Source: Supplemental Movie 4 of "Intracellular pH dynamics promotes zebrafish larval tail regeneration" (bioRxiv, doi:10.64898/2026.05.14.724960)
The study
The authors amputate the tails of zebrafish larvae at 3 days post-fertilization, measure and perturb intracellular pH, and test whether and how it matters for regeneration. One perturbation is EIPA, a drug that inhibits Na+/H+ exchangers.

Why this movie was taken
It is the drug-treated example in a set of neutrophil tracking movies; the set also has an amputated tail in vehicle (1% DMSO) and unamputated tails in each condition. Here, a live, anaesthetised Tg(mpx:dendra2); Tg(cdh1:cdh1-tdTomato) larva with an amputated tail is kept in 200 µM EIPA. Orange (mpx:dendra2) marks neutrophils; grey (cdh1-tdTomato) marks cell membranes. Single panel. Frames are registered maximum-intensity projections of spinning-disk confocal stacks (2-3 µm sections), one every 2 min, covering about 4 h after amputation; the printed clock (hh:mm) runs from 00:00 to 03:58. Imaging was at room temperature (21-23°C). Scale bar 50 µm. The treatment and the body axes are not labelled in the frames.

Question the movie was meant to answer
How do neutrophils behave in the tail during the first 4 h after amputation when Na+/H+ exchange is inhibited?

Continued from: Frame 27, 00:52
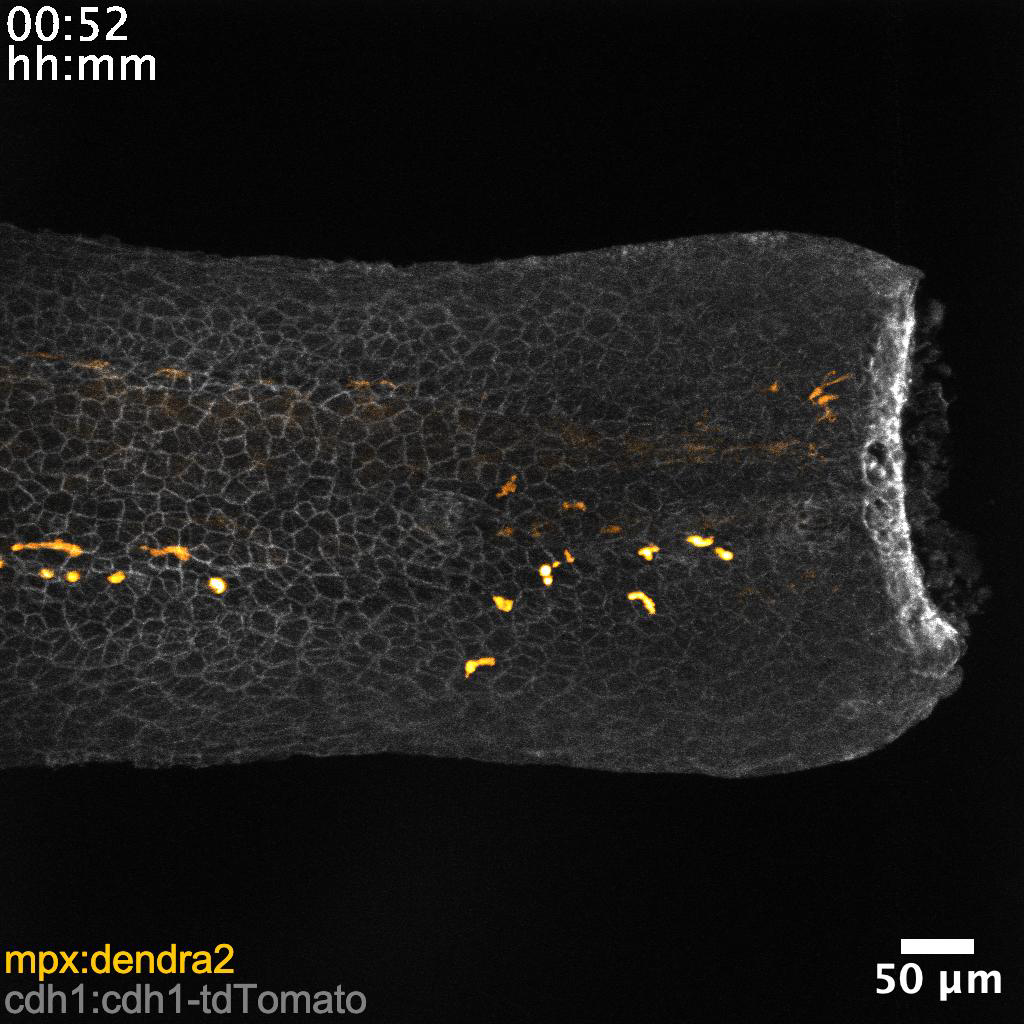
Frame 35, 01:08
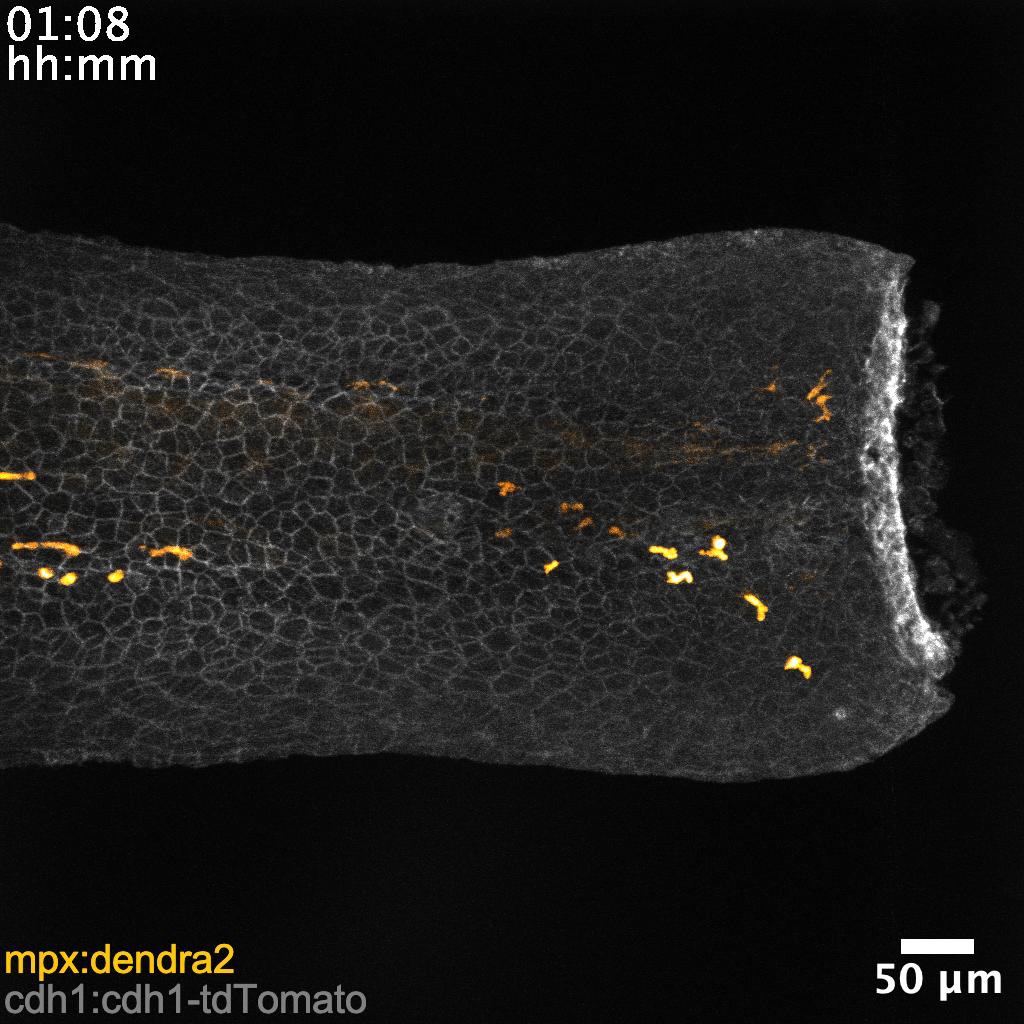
Neutrophils in EIPA now make their fastest and most directed advance, through the ventral fin. The more ventral of the two recruits crawls about 220 µm distally in 16 min (roughly 14 µm/min), overtakes the stalled leaders and is now nearest the wound, about 90 µm from the cut. Its partner covers roughly 120 µm, then pauses beside the distal cluster. A third cell first angles dorsally, then turns and advances about 80 µm; crossing paths make these last two identities tentative. Such persistence fits wound guidance and argues against a general loss of motility. Yet the two touching leaders nearer the midline still hold about 125 µm away, so local tissue structure or cell state probably matters. No bright neutrophil has reached the margin.

Proximally, the round cell vanishes, while other bright bodies appear briefly, again suggesting circulation.

In the epidermis, the dark spaces behind the margin largely close without clear shortening of the cut face. Fluid loss or resealing between cells would explain this, so the early swelling was transient even in EIPA.

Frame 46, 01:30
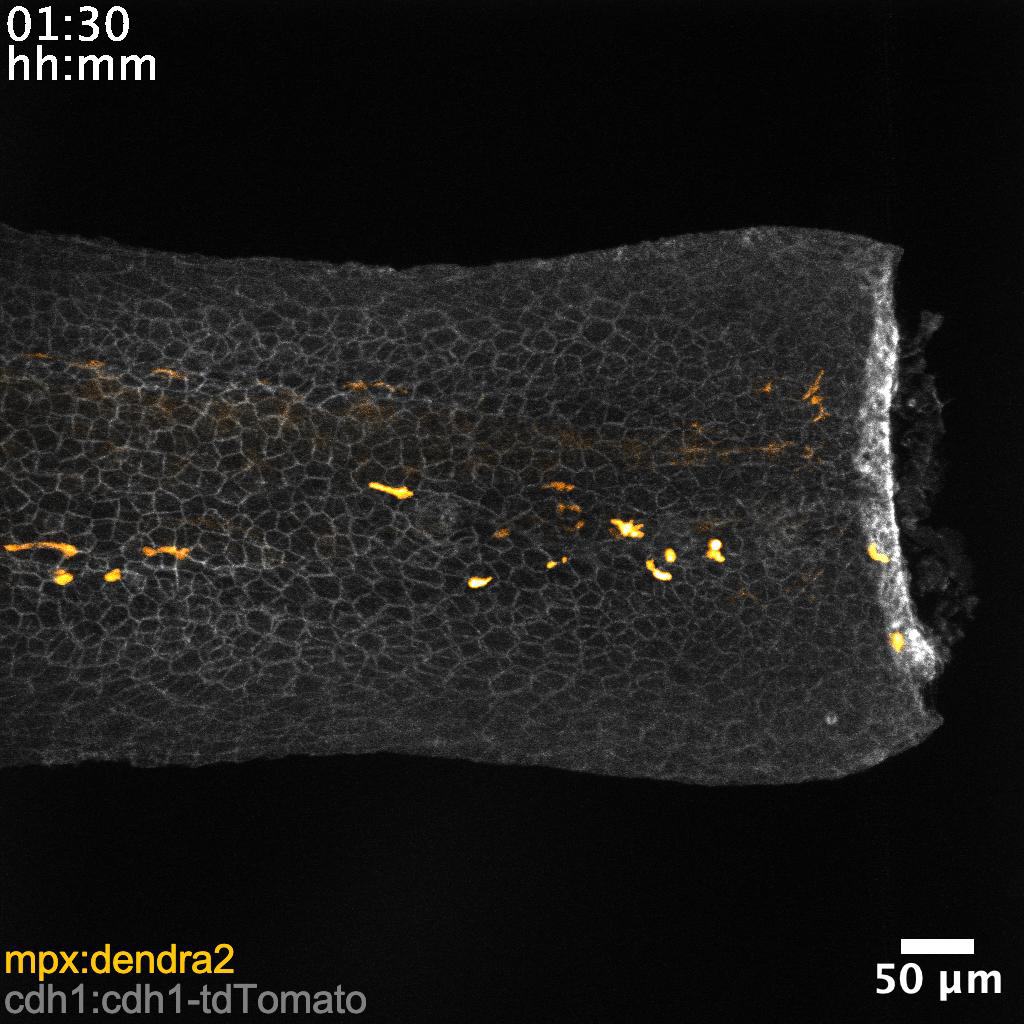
Neutrophils in EIPA reach the wound for the first time. The two ventral-fin leaders cover their last stretch at about 12-22 µm/min and meet at the ventral part of the Cdh1-dense margin by 01:16. They then crawl dorsally along the rim together until, after 01:26, one stays near the mid-margin and the other doubles back about 40 µm ventrally. This switch from approach to patrolling fits arrival at the cue source, or confinement by the margin.

Recruitment continues: an elongated cell enters proximally and runs about 260 µm distally (roughly 12 µm/min). Behind the distal cluster, a dim cell visible from about 01:10 brightens by 01:18, then crawls about 70 µm to the cluster (roughly 6 µm/min). Its gradual brightening suggests it emerged from deeper tissue rather than arriving by the circulation. The cluster's stalled cells still gain no ground, so fast and stationary neutrophils share the same drug exposure.

The epidermis lets the cut face re-lengthen by about 8% as the ventral fold opens, suggesting that margin tension has partly relaxed.

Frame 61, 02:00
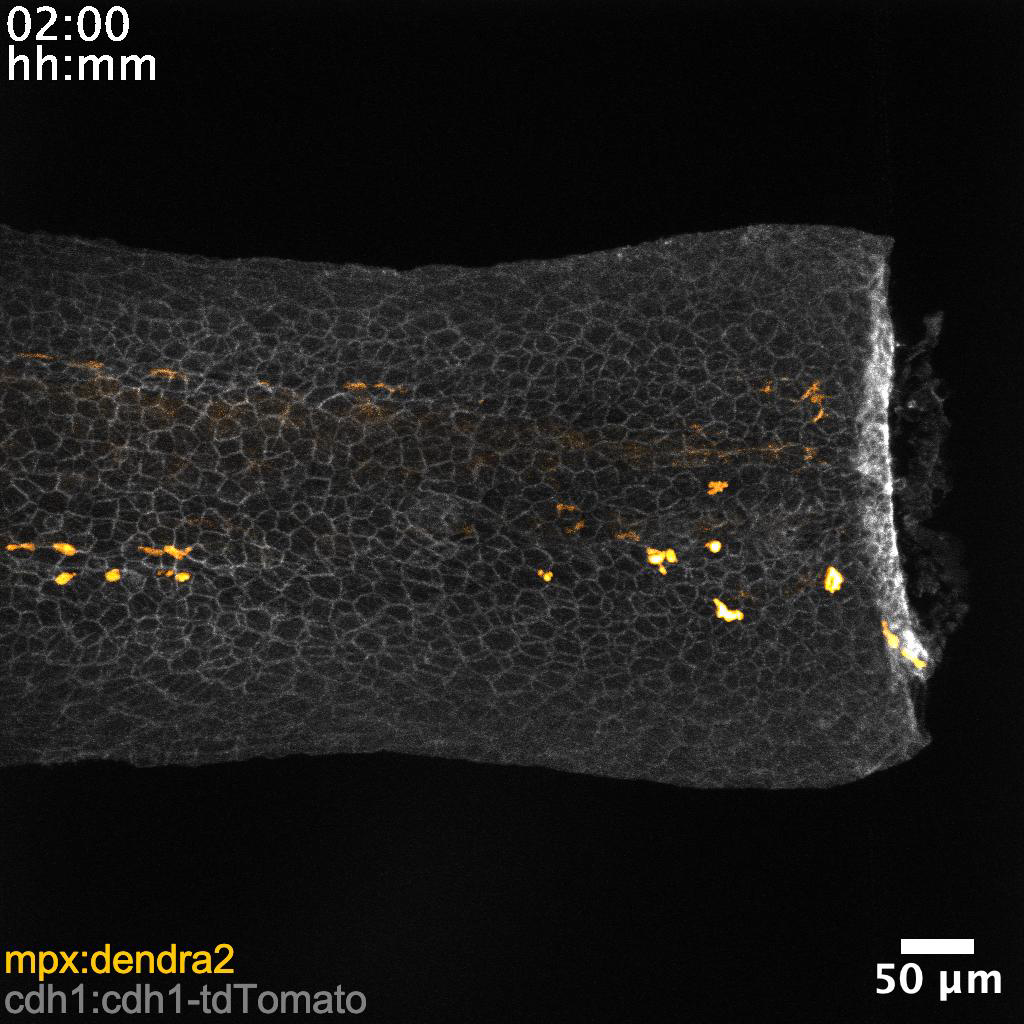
Neutrophils in EIPA hold at the wound while a third closes in and more gather behind. The two at the rim pass repeatedly along the ventral half of the margin, meet at 01:44, separate to about 85-90 µm apart by 01:50, then return ventrally. Such patrolling fits retention by a local cue, or confinement along the edge.

The elongated recruit keeps running, about 170 µm in 12 min (roughly 14 µm/min), and joins the distal cluster by 01:42. From 01:46 a bright cell, perhaps the same one, leaves the cluster dorsally and runs about 100 µm distally in 8 min (roughly 13 µm/min). It fades to a dot at 01:56, probably moving deeper, then turns ventrally and lies about 45 µm behind the rim at 02:00. The two rim cells are visible during its approach, so it is a new arrival, not a retreating rim cell. Another cluster cell leaves ventrally, a round one stays about 125 µm from the cut, and a dimmer, probably deeper cell advances about 105 µm.

The epidermis lets the cut face lengthen by a few percent more, and its rim narrows, consistent with continuing relaxation and smoothing of bunched cells.

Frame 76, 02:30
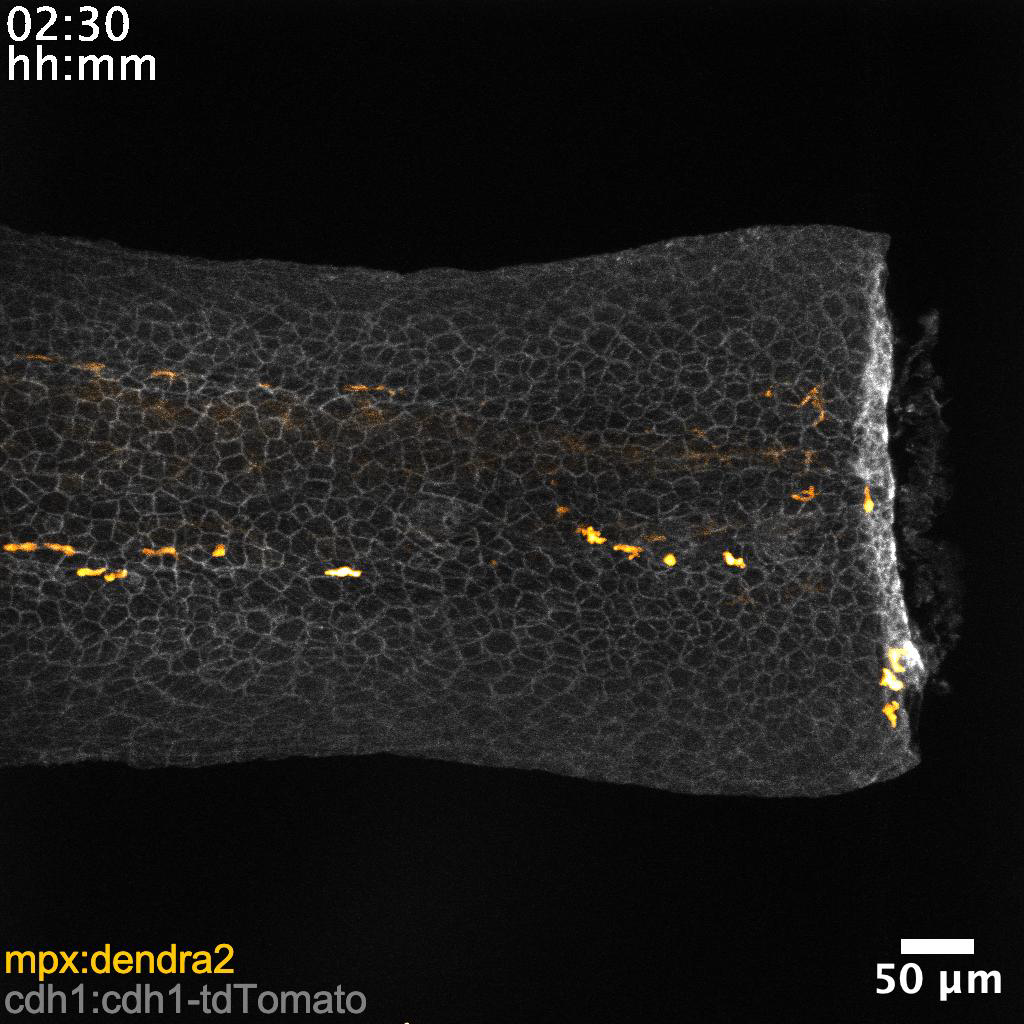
Neutrophils in EIPA accumulate at the wound, doubling from two in the rim to four. By 02:04 the cell that was waiting behind the rim has entered it, so three occupy the margin at once. The cell that left the distal cluster ventrally crawls about 125 µm, fastest at first (about 13 µm/min), and joins them by 02:20. The first of these newcomers travels dorsally along the rim at roughly 4-5 µm/min and settles at mid-margin. Another rim cell reaches the ventral corner, wanders proximally and returns, leaving three gathered ventrally. Turning back fits retention by a wound cue or neutrophil-neutrophil signalling, though the margin also confines them.

Recruitment continues unevenly. A dim, probably deeper cell advances about 60 µm, and a proximal-row cell departs distally by about 110 µm. The distal cluster mostly reshuffles and spreads proximally; its round cell apparently elongates only late, gaining about 15 µm.

The epidermis lengthens the cut face by another 4% or so as the rim thins, suggesting continued relaxation.

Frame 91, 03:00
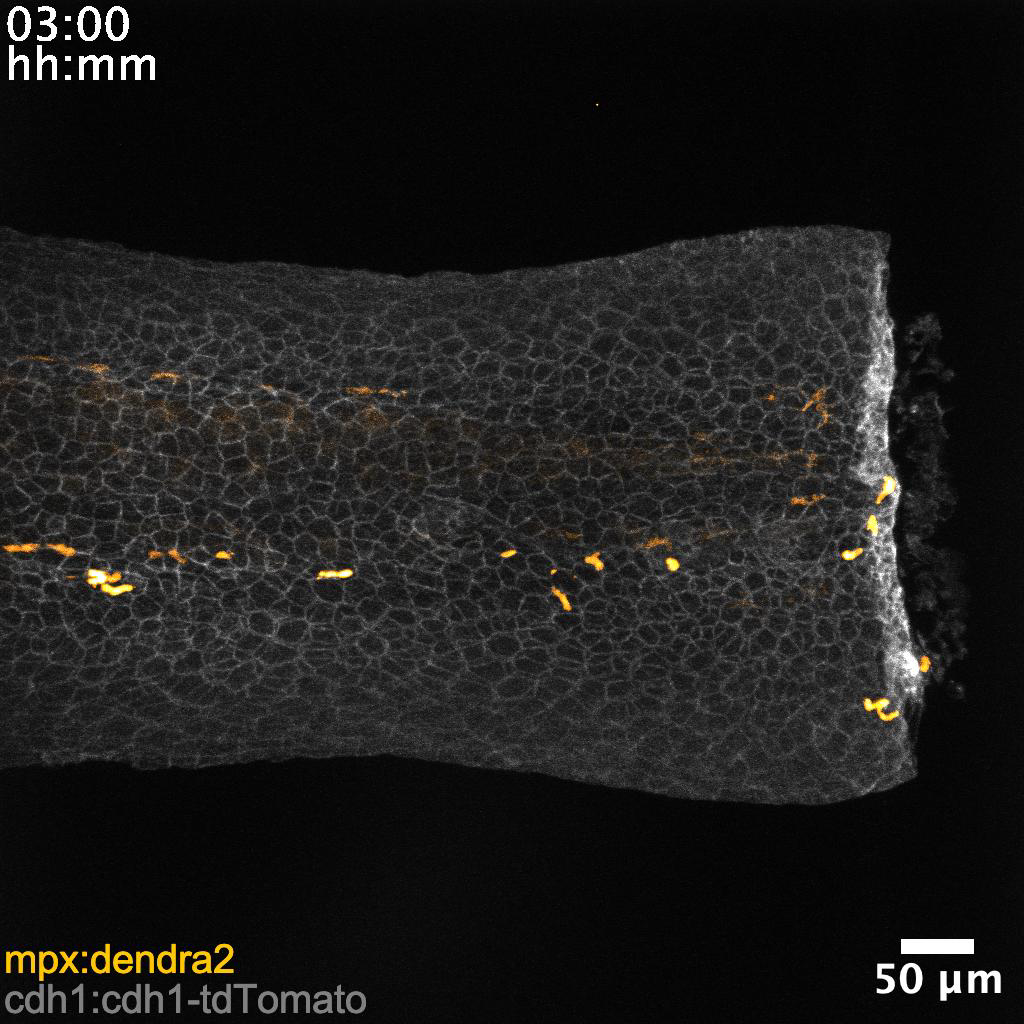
Neutrophils in EIPA keep patrolling the wound and gain one recruit, bringing the count at or just behind the rim from four to about five. The newcomer is probably the cell that stalled for so long at the front of the distal cluster: it creeps about 25 µm, covers another 55 µm between 02:44 and 02:56 (about 4-5 µm/min), then slows at the inner edge of the rim. Its arrival shows that the stall was reversible.

At the rim, one ventral cell crawls dorsally and meets the mid-margin cell, which barely moved until then. Another works back and forth around the Cdh1-dense bulge and the third remains near the ventral corner. This again fits local retention, with possible neutrophil-neutrophil attraction. Behind them, the cluster disperses: one cell turns ventrally and then proximally, so guidance there seems weak or waning.

The epidermis lengthens the cut face by only about 2%, so relaxation is slowing, but its mid-margin now bows outward by a few micrometres at the level of the body axis. In other cut larval tails, notochord cells are squeezed out as a bead within minutes [PMC6167316]; this dome may be a late, small version, though the notochord is unlabelled.

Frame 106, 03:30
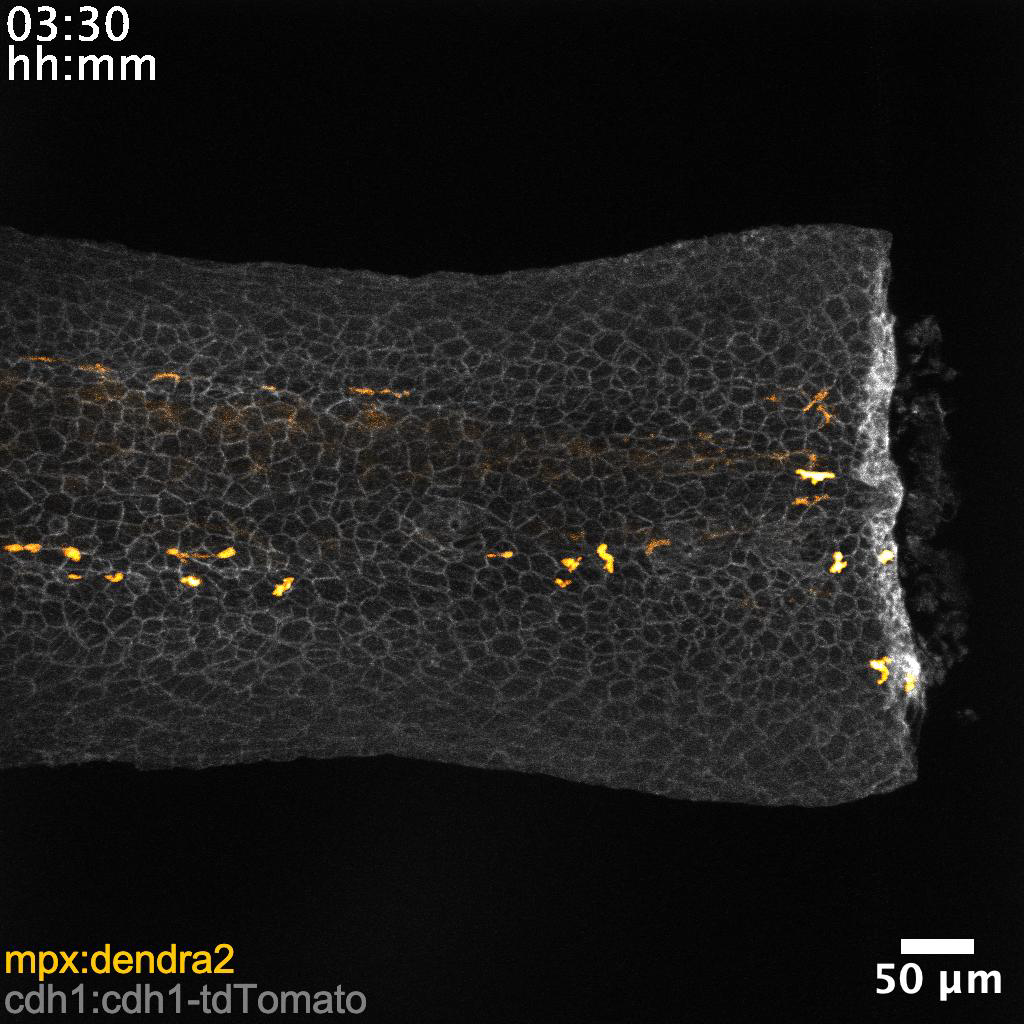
One neutrophil in EIPA now backs away from the wound and no new cell arrives, so recruitment has paused. The mid-margin cell shuffles within the rim until about 03:20, then moves proximally about 35 µm, mostly after 03:24 (roughly 5 µm/min), ending about 50-55 µm behind the cut. This is the clearest retreat so far and may be the start of reverse migration, which in other larval tail wounds looks more like random dispersal than directed escape [PMC3413999], or just a wider patrol.

Retention still dominates: one neighbour moves about 20 µm ventrally and parks in the rim, while the ventral-corner cell reaches the ventral Cdh1-dense bulge, backs off and returns. The newest recruit shrinks to a faint dot, then brightens, probably having moved deeper.

In the distal cluster, the foremost cell also reverses, by about 45 µm, and the tight proximal group spreads out. Wound guidance may be weakening, though two reversals cannot show that, nor separate EIPA from normal timing.

The epidermis barely changes the cut face, so relaxation has nearly plateaued, while the mid-margin dome at the body axis grows slightly.

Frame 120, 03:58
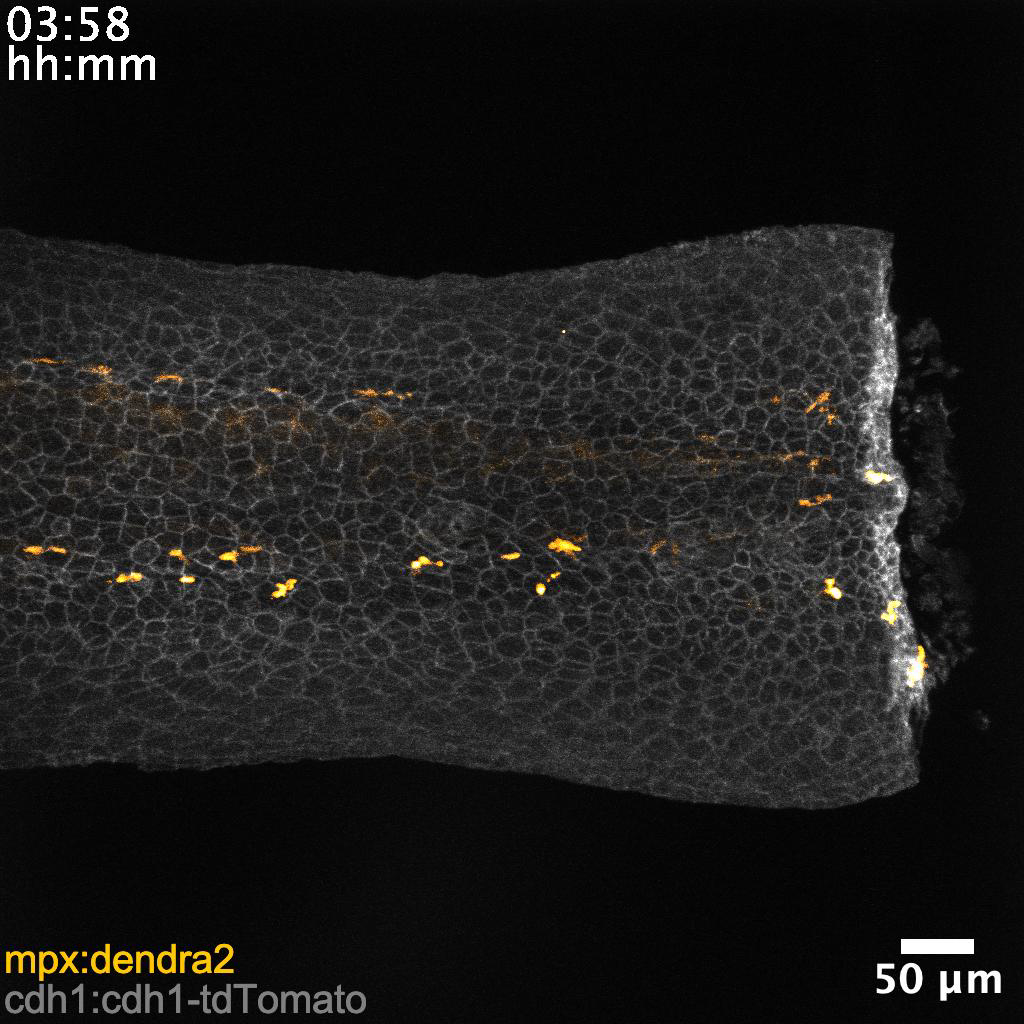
Neutrophils in EIPA still hold near the wound at 4 h: the retreat I flagged at 03:30 as possible reverse migration proves to be a wide loop. That cell backs proximally another 55 µm by 03:44 (about 4 µm/min), reaching roughly 110 µm behind the cut, then turns and covers about 100 µm back to mid-margin, fastest just after the turn (about 10 µm/min). A guidance cue may still reach that far, although chance turning along a tissue track is possible.

The other four stay close. The newest recruit reaches its rim neighbour, touches it for several minutes, then backs off about 30 µm as the neighbour moves ventrally; the ventral pair circles the Cdh1-dense bulge. No new cell joins these five, and the foremost cluster cell retreats about 30 µm late, so recruitment still looks paused.

The epidermis holds its cut face steady while the mid-margin dome bulges a little farther, perhaps from notochord pressing outward. Overall, crawling, arrival and retention all persist in EIPA. Vehicle-treated neutrophils in this set move more of the time and somewhat faster, so EIPA may slow them, but that compares one larva with one.

